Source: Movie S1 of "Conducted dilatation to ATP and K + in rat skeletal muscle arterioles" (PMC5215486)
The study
The author isolates arterioles from the cremaster muscle of male Wistar rats, mounts them on glass pipettes at 80 mmHg and about 34.5 °C so that they develop their own (myogenic) tone, applies agents to one end, and measures inner diameter there and at sites up to 1000 µm away.

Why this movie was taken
It is the representative recording for acetylcholine (ACh, 10 µM in the pipette), given as a brief pressure pulse (up to 500 ms) from a fine micropipette to the outside of the arteriole at its downstream end. No inhibitor is mentioned. Single panel: transmitted light (grey) with fluorescence overlaid (green). Green is carboxyfluorescein mixed with the ACh, showing where the ejected solution goes; it is not a cell signal. The delivery pipette was often moved away straight after the pulse. 10× objective; images acquired at 1 Hz (playback timing of this file not stated); about 1.2 mm of arteriole per field. No clock or scale bar is visible in the frames supplied.

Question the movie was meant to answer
Does arteriole diameter change after a local ACh pulse, and if so where and when along its length?

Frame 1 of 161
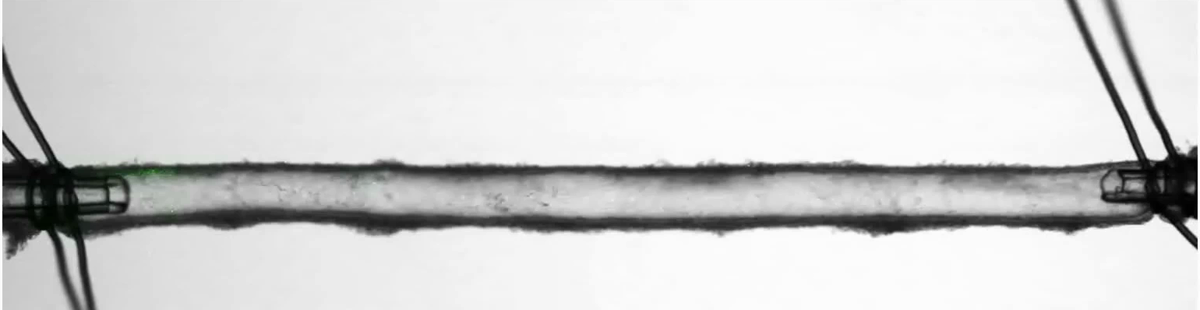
This is a resistance arteriole from rat cremaster muscle, tied onto a glass cannula at each end and held at 80 mmHg. Its wall has a thin endothelial lining, whose cells run along the vessel, and smooth muscle wrapped around it; the dark bands are that wall in side view, with ragged connective tissue outside and a pale lumen between. Pressure stretch normally depolarises the smooth muscle, opens voltage-gated calcium channels and keeps it partly contracted, so the vessel has room to dilate. In other arterioles, ACh acts on endothelial muscarinic receptors, raising calcium, opening calcium-activated potassium channels and releasing nitric oxide. The hyperpolarisation can spread through gap junctions and relax muscle the drug never reached (PMC12162255). The experiment asks whether a brief ACh pulse at one end does this here.

The lumen is now fairly even along its length, roughly 35-40 µm across by the stated field width, with no local dilation. This is probably the resting, toned state, though one frame cannot show how much tone there is. Faint carboxyfluorescein already lies along the wall beside one cannula, marking the downstream end; it may be residue from an earlier ejection, slight pipette leak or the start of the pulse.

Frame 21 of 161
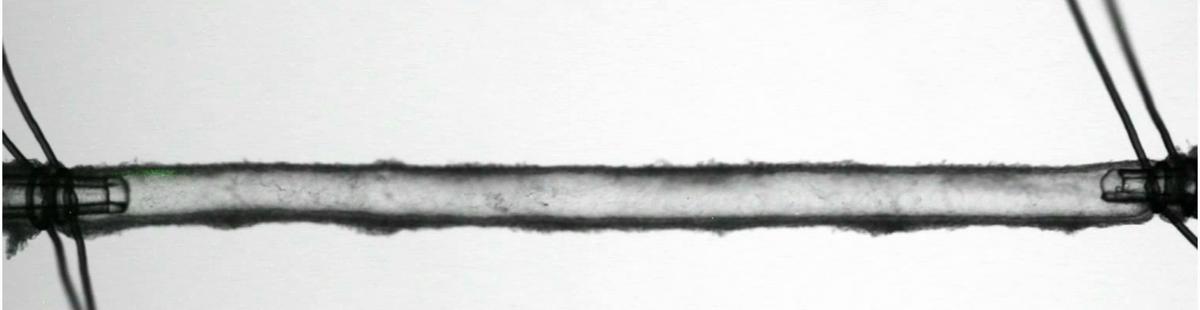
The arteriole holds its diameter over this interval. Neither wall moves measurably at the downstream end, midway or near the far cannula, so smooth muscle contraction is still balancing the 80 mmHg distending pressure. Underneath, calcium entry and myosin light-chain phosphorylation are probably steady. The vessel also shows no rhythmic narrowing and widening (vasomotion), which gives a stable baseline against which even a small dilation should stand out.

The fluorescence beside the downstream cannula stays as a faint, narrow strip on the wall, without spreading into the bath or along the vessel. A fresh ejection should appear as a brief plume and then wash away, so the start of a pulse, one option in the first note, now looks unlikely. Residual dye held in the wall, or autofluorescence, fits better; a slow leak is not excluded, but any ACh escaping is causing no progressive local dilation. There is as yet no response to interpret.

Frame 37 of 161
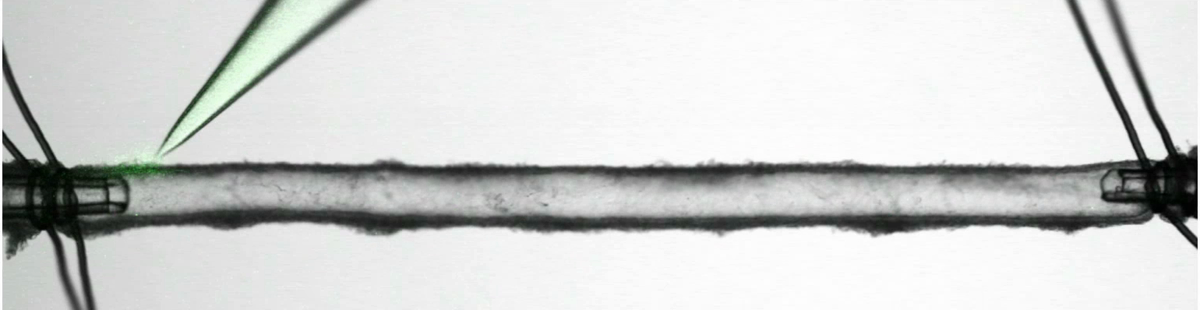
The arteriole now has ACh solution reaching its outer wall at the downstream end, but its smooth muscle has not yet relaxed. The delivery pipette moves in until its tip almost touches the wall, trailing a faint carboxyfluorescein plume throughout the approach. That looks more like continuous leak than a single pulse of up to 500 ms, so the main ejection may still be to come. The plume drifts toward the nearby cannula, away from the rest of the vessel, and by the end the dye brightens on the wall beneath the tip.

Lumen width is unchanged there, midway and at the far end. The ACh dose may still be too small or too recent: ACh must cross connective tissue and smooth muscle to reach endothelial receptors, and relaxation follows only after further signalling. The earlier wall strip was present before the pipette entered the field, making residue or autofluorescence likelier than leak.

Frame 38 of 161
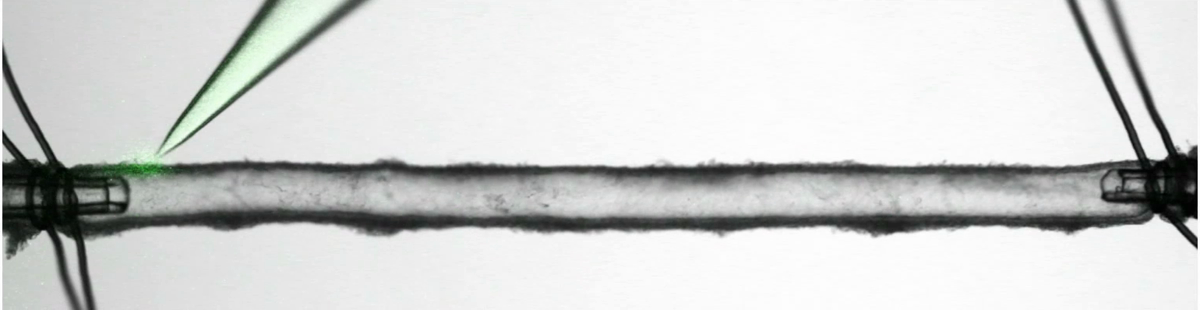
The arteriole's smooth muscle begins to relax at the exposed end. Both walls move outward there, widening the vessel by about 2 µm roughly 100 µm upstream of the pipette tip and by about 0.5 µm a little further along; at 400 µm and beyond the change is only about 0.2 µm. The widening is largest close to the ACh, so it looks like a local response that has just started rather than a pressure step, which would widen the whole vessel together.

The pipette tip is now still, and carboxyfluorescein brightens and thickens in the outer wall beneath it, extending toward the nearby cannula with only a faint fringe the other way. No large cloud has appeared, so the ACh that acted is probably what leaked onto the wall during the last few frames. If frames are one second apart, a delay of about five seconds since dye first rose in the wall leaves time for ACh to cross the wall, raise endothelial calcium, hyperpolarise the muscle and let myosin dephosphorylate. None of these steps is measured here.

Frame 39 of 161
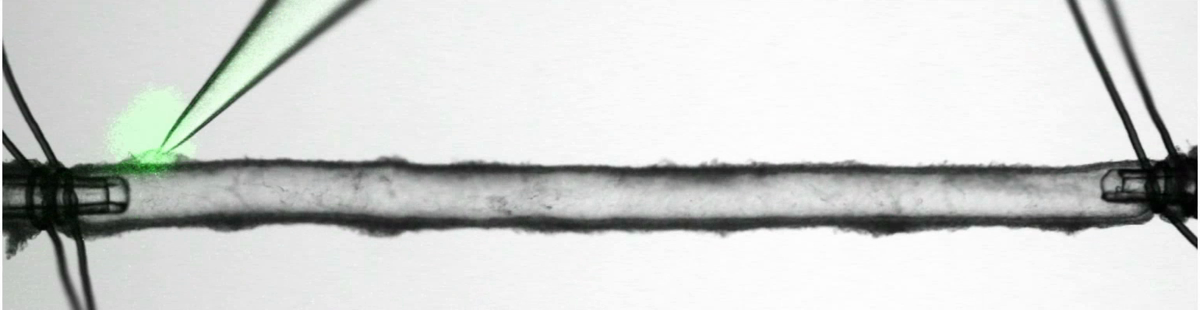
The arteriole now receives its main ACh dose at the downstream end, while the dilation that began a frame earlier grows quickly. The exposed end is about 5 µm wider than at rest and the midsection about 1 µm; the far third has gained only about 0.5 µm. The smooth muscle is therefore relaxing in a graded front that runs upstream from the pipette. The wall also slides up to about 4 µm toward the upstream cannula although the cannulae stay still, probably because muscle that is still contracted pulls on the slackening stretch.

Carboxyfluorescein abruptly fills a cloud roughly 90 µm wide around the tip, and the jet lifts loose connective tissue beneath it. The earlier, smaller rise in dye was therefore probably leak, and relaxation that was already under way cannot have been started by this jet. The cloud reaches only a few tens of micrometres upstream of the tip. The midsection, several hundred micrometres away, widens without visible dye, which suggests a signal carried along the wall. The new dose will probably add to the response.

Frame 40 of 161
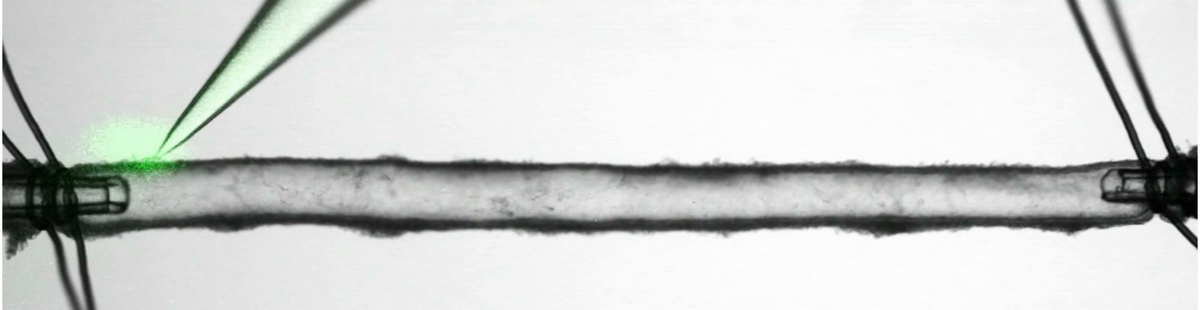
The arteriole's dilation sweeps into the midsection as the ACh pulse ends. The vessel is now about 7 µm wider than at rest near the pipette, nearly 4 µm wider 400-500 µm upstream, and only about 1 µm wider toward the far cannula. Each site is at a different stage of relaxation, as expected if a hyperpolarising signal closes calcium channels in muscle progressively further from the source, or if remote muscle takes longer to respond to a weaker signal. The wall has slid up to about 6 µm toward the upstream cannula, probably pulled by the stretch that still holds tone.

The carboxyfluorescein cloud flattens and drifts toward the nearby cannula, away from most of the vessel, and the connective tissue that the jet had lifted settles back. Dye stays concentrated in the outer wall beneath the tip, where the tissue probably holds solution and lets ACh keep diffusing inward. Dye marks delivery rather than receptor exposure, but no visible dye lies within hundreds of micrometres of the widening midsection, so spilled ACh is an unlikely cause there.

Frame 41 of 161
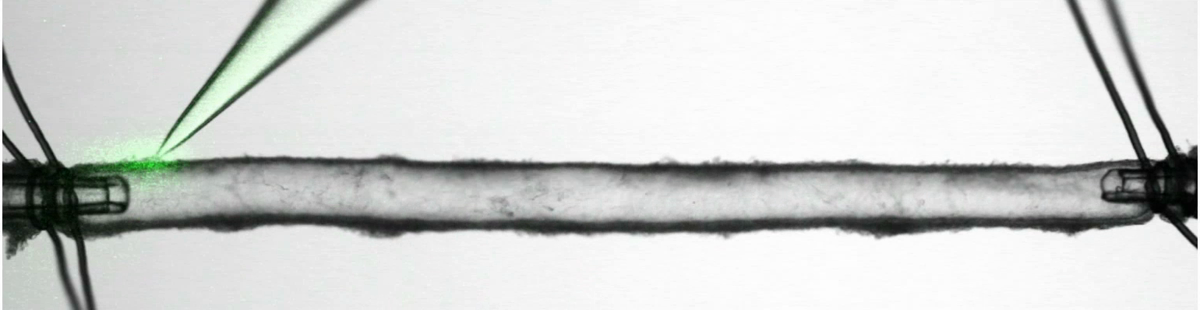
The arteriole's dilation nears its limit at the exposed end and now reaches the upstream third. The vessel is about 8.5 µm wider than at rest near the pipette, 6 µm midway and 3 µm toward the far cannula, where the gain has more than doubled in this frame. Remote smooth muscle is now yielding to the 80 mmHg in earnest. The wall's slide toward the upstream cannula stops growing in the midsection, probably because the muscle that was pulling on it is relaxing too.

The carboxyfluorescein cloud mostly clears, but dye stays bright in the outer wall beneath the tip, supporting the idea that connective tissue holds the solution. The pipette has not withdrawn and a faint halo remains at its tip, so leak may also be topping up this store. A weak speckle now reaches partway across the lumen image. That may be dye spreading around the vessel's outer surface or inward through the wall; this side-on projection cannot tell which, so it does not prove ACh has reached the endothelium.

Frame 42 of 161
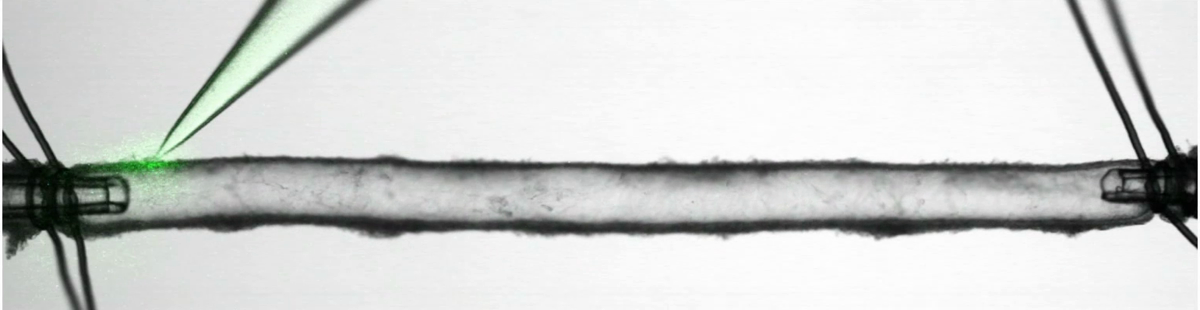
The arteriole's far end catches up: muscle 650-850 µm upstream of the pipette widens from about 3 to 5.5 µm above rest in this one frame, while the exposed end gains only about 0.5 µm more. Even 900 µm from the tip the vessel is now about 4 µm wider, through outward movement of both walls. Half of the dilation is reached about 2.5-3 frames later at 900 µm than at 100 µm, so if frames are one second apart the visible front has run at about 0.3 mm per second.

Carboxyfluorescein stays within about 60 µm of the tip and fades slightly. ACh or nitric oxide would need minutes to diffuse along the outside, so the best guess is hyperpolarisation passing through gap junctions, probably along the endothelium, and closing calcium channels in remote muscle. Passive electrical spread should take well under a second over this distance, so the lag probably also includes slower muscle relaxation to a weaker signal, or an active relay. A pressure rise does not fit an order that starts beside the pipette and ends at the far cannula.

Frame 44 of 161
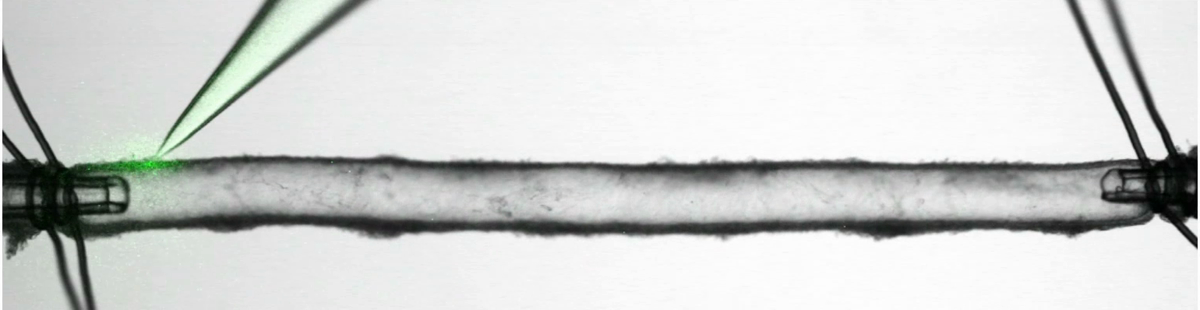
The arteriole is now dilated along its whole length, and its smooth muscle is close to the bottom of its tone for this response. The outer diameter is about 9.6 µm above rest near the pipette, 7.6 µm midway and 7 µm toward the far cannula; the lumen has gained roughly 10 µm on average, more than a quarter of its resting width. The steps are shrinking everywhere, with the last sizeable gain at the far end.

The dilation falls off only gently, so about two thirds of the local response survives 900 µm from the ACh. In mouse cremaster arterioles, ACh dilation also travels along the vessel with little loss, which has been put down either to spread of hyperpolarisation through endothelial gap junctions or to a regenerative relay (PMC12162255). One vessel's diameter cannot separate these, and voltage is not measured. Carboxyfluorescein remains in the wall under the tip without visible spread upstream, so most of the muscle that has relaxed has probably not met the drug.

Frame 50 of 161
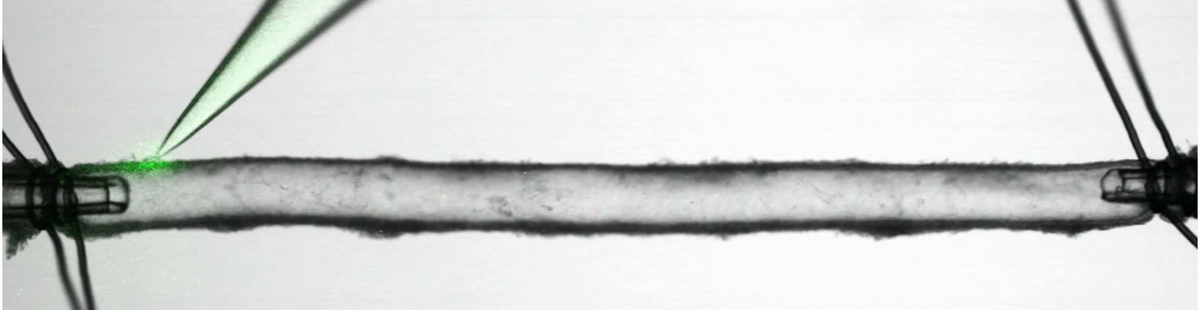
The arteriole passes its widest point and its smooth muscle begins to regain tone. The outer diameter peaks around frames 45-47, about 10 µm above rest near the pipette and 7 µm toward the far cannula, then falls by about 1 µm everywhere by the end of the interval. The whole length turns over almost together, unlike the staggered onset, which suggests one fading signal shared along the vessel. If frames are one second apart the peak comes 6-8 seconds after the main pulse, a little later than the roughly 5 seconds reported in mouse cremaster arterioles in vivo (PMC12162255).

Carboxyfluorescein thins in the bath but stays in the outer wall beneath the tip, with a faint halo that fits continuing leak. The muscle is therefore narrowing the vessel while some ACh is probably still being supplied. Falling ACh at the wall surface, desensitising receptors, cholinesterase or a declining endothelial calcium signal could each cause this. As hyperpolarisation wanes, calcium channels reopen and rephosphorylated myosin works against the 80 mmHg again.

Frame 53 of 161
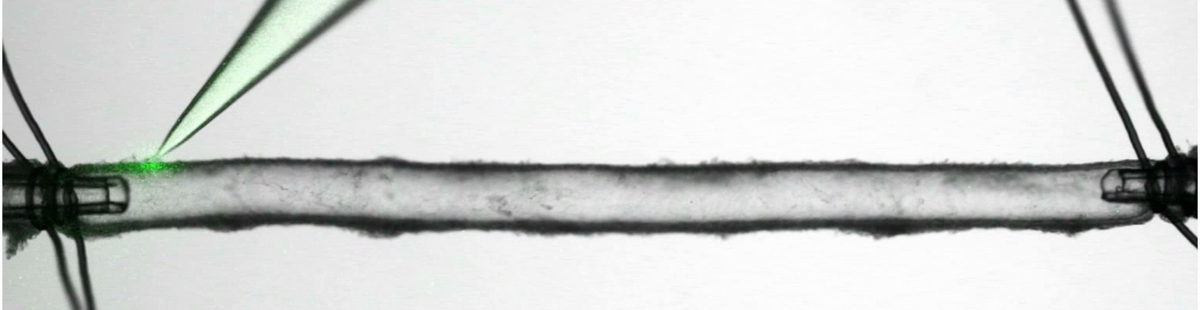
The arteriole's smooth muscle is regaining tone quickly along its whole length. In these three frames the outer diameter shrinks by a further 1.2-1.6 µm, leaving it about 7 µm above rest near the pipette, 5 µm midway and 4.6 µm toward the far cannula. Both walls move inward, so this is constriction rather than sideways drift, and about a third of the dilation has already been undone. Reopening of calcium channels and rephosphorylation of myosin are the likely steps, although neither is measured.

Carboxyfluorescein keeps thinning around the tip and in the bath, while the strip in the outer wall hardly fades. The vessel is narrowing faster than the wall loses dye. The response may depend on the fresh ACh reaching the wall rather than on what the connective tissue holds, or the endothelium may be responding less to the same ACh. The recovery of tone argues further against a lasting pressure rise. It takes the same form at both ends, which fits remote muscle following a signal set by the exposed segment.

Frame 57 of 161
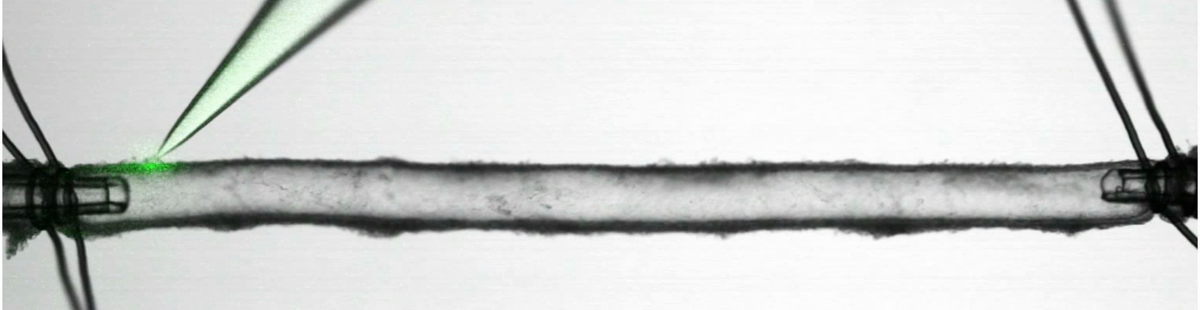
The arteriole goes on regaining tone, but more slowly. Over these four frames the outer diameter falls by about another 1 µm, to about 6 µm above rest near the pipette, 4.3 µm midway and 3.8 µm toward the far cannula. The pace is down to roughly half of that in the previous interval, so the smooth muscle seems to be approaching a new, partly relaxed balance against the 80 mmHg rather than returning straight to rest.

The carboxyfluorescein strip in the outer wall and the halo at the pipette tip hold nearly steady. A store left by a single pulse should keep fading, so leak from the parked pipette is probably replacing what washes away. A low, continued ACh supply could explain why recovery is levelling off: the large pulse response dies away, leaving a smaller dilation sustained by leak. Slowing is also what any exponential recovery of muscle calcium and myosin phosphorylation would show, so the frames do not settle it.

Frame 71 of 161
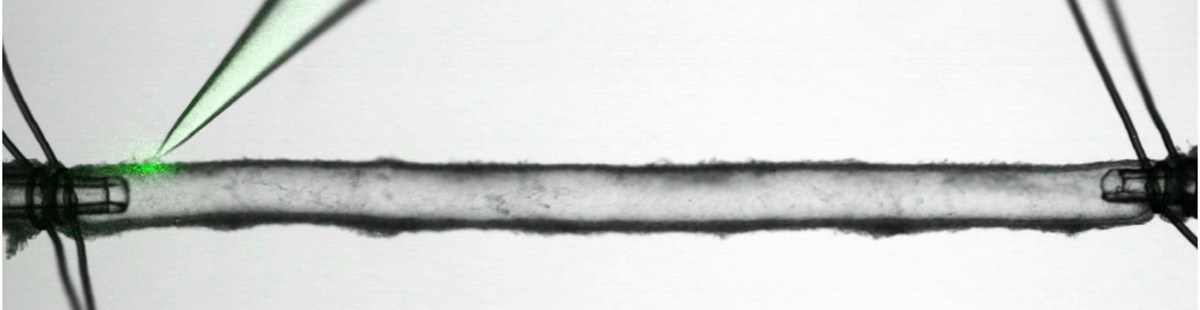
The arteriole stops recovering and stays partly dilated, 4-5 µm wider than at rest along its length. Near the pipette it keeps narrowing slowly, from about 6 to 4.8 µm above rest. Farther upstream it bottoms out around frame 61 and then widens again by about 0.5-1 µm, so that by the end the two ends are almost equally dilated. Remote smooth muscle is therefore losing a little tone a second time.

The pipette is still parked, the carboxyfluorescein strip does not fade, and the halo at the tip brightens slightly from about frame 60. A steady or slightly stronger leak is therefore the likely reason for the plateau. Why the second widening is clearer far from the ACh is unknown; the exposed segment may be partly desensitised while its endothelium still sends a signal upstream, or the remote muscle may be fluctuating on its own. If leaked ACh sustains the dilation, withdrawing the pipette should let tone return; if the muscle has simply found a new balance, the vessel should stay wide.

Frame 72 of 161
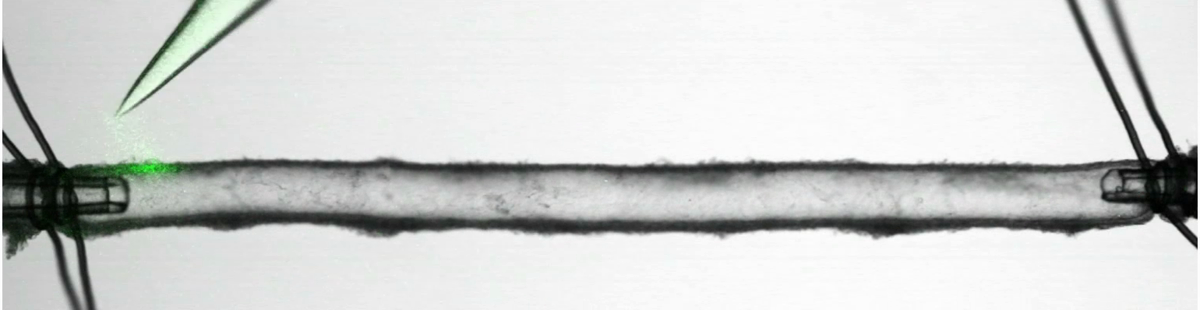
The arteriole's downstream wall is losing its direct ACh supply, while the vessel stays dilated for now. The delivery pipette has pulled back to roughly 45 µm from the wall, beginning the test proposed in the last note. A faint carboxyfluorescein trail hangs between tip and wall, which supports continuing leak over a store left by the pulse alone, though some could be dye dragged off the wall as the tip moved. The strip in the outer wall stays about as bright, so the connective tissue still holds solution and the endothelium may go on seeing ACh for some time.

The exposed end narrows by about 0.2 µm, continuing its slow decline, and the midsection and far end do not change. That is expected after one frame: bound ACh must first wash out or be broken down, then muscle calcium and myosin phosphorylation must recover. Faster narrowing as the strip fades would favour sustained ACh signalling; a lasting plateau would favour a new balance in the muscle.

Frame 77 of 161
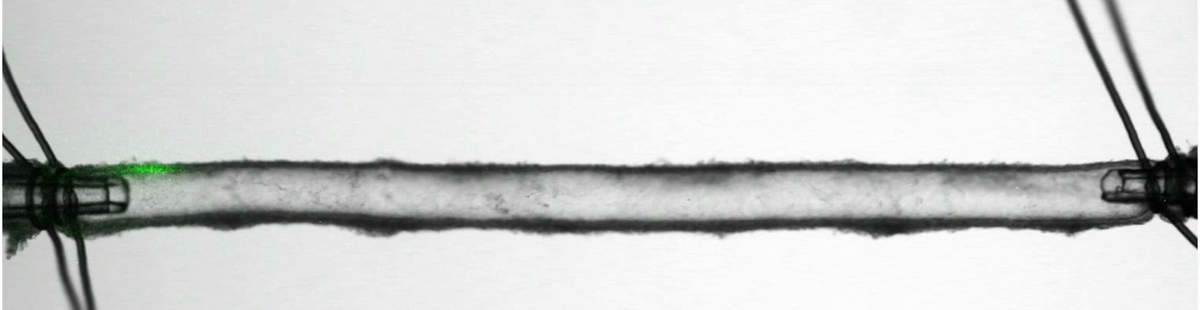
The arteriole has lost its outside ACh source, and its smooth muscle is regaining tone. The outer diameter falls from about 4.5 to 3.4 µm above rest near the pipette and from about 4.3 to 3.4 µm midway. The far end, which stayed level for another frame or two, then starts down to 3.7 µm. Recovery therefore also runs ahead at the exposed end, although the lag is short.

The delivery pipette leaves the field within one frame and the carboxyfluorescein haze by the wall clears over the next few, as expected of a halo that leak had been feeding. The strip in the outer wall loses about a quarter of its added dye over the same five frames, after holding steady for as long as the pipette was parked. That is what a leak-fed store should do, and the vessel narrows as it drains. The withdrawal test therefore favours ACh leak as the cause of the plateau. Dye is not a measure of ACh, however, and cholinesterase in the tissue may remove the drug first.

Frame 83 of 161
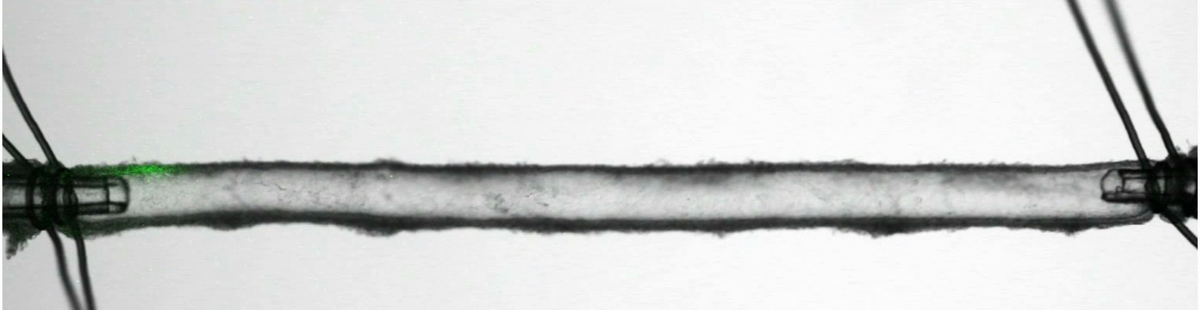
The arteriole's smooth muscle keeps regaining tone about ten frames after the ACh pipette left the wall. The outer diameter falls by roughly another micrometre to about 2.5 µm above rest, little more than half of the dilation present when the pipette withdrew. The exposed end, midsection and far end now narrow almost in step, so the gradient along the vessel has disappeared, and any remaining signal is probably weak and evenly shared.

The carboxyfluorescein strip in the outer wall also keeps fading and does not spread upstream, with just under 60% of its added dye left. Its fall and the narrowing of the vessel run nearly in parallel. This fits connective tissue slowly releasing ACh and dye together, with endothelial signalling declining as the store empties. Two slow decays can also coincide by chance, so muscle that is simply slow to restore calcium entry and myosin phosphorylation remains possible. Return toward the resting diameter makes a lasting pressure change unlikely.

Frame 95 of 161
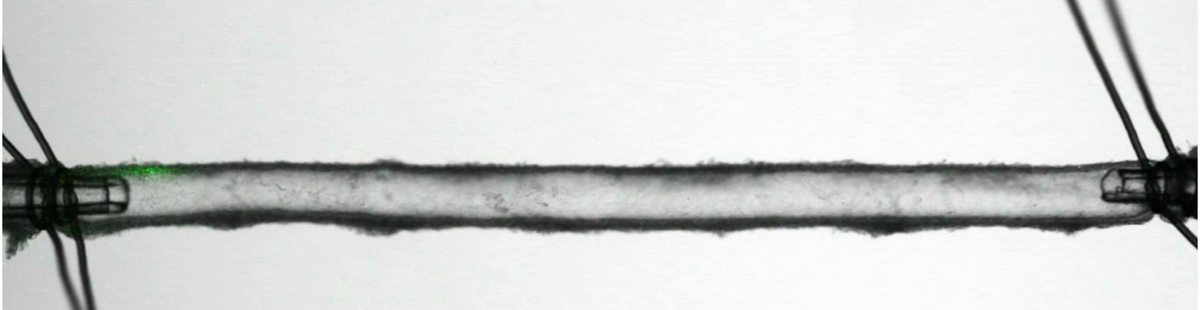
The arteriole approaches its resting tone as the downstream wall slowly loses the delivered solution. Over these 12 frames the outer diameter falls by another micrometre, to about 1.5 µm above rest along the whole vessel, and each frame brings a smaller step than before. The decline is gradual and similar everywhere, as expected when smooth muscle calcium entry and myosin phosphorylation climb back toward the balance set by the 80 mmHg.

The carboxyfluorescein strip dims and its upstream fringe thins, leaving nearly 40% of the dye that was added, against about a third of the dilation. The two still fall together, which supports slow release of ACh from connective tissue as the pacemaker of recovery. In mouse cremaster arterioles in vivo, a brief ACh pulse is over within 10-20 seconds (PMC12162255). If frames are one second apart this vessel is taking much longer, probably because leak prolonged the exposure. Part of the remaining strip may be the signal present before the pulse.

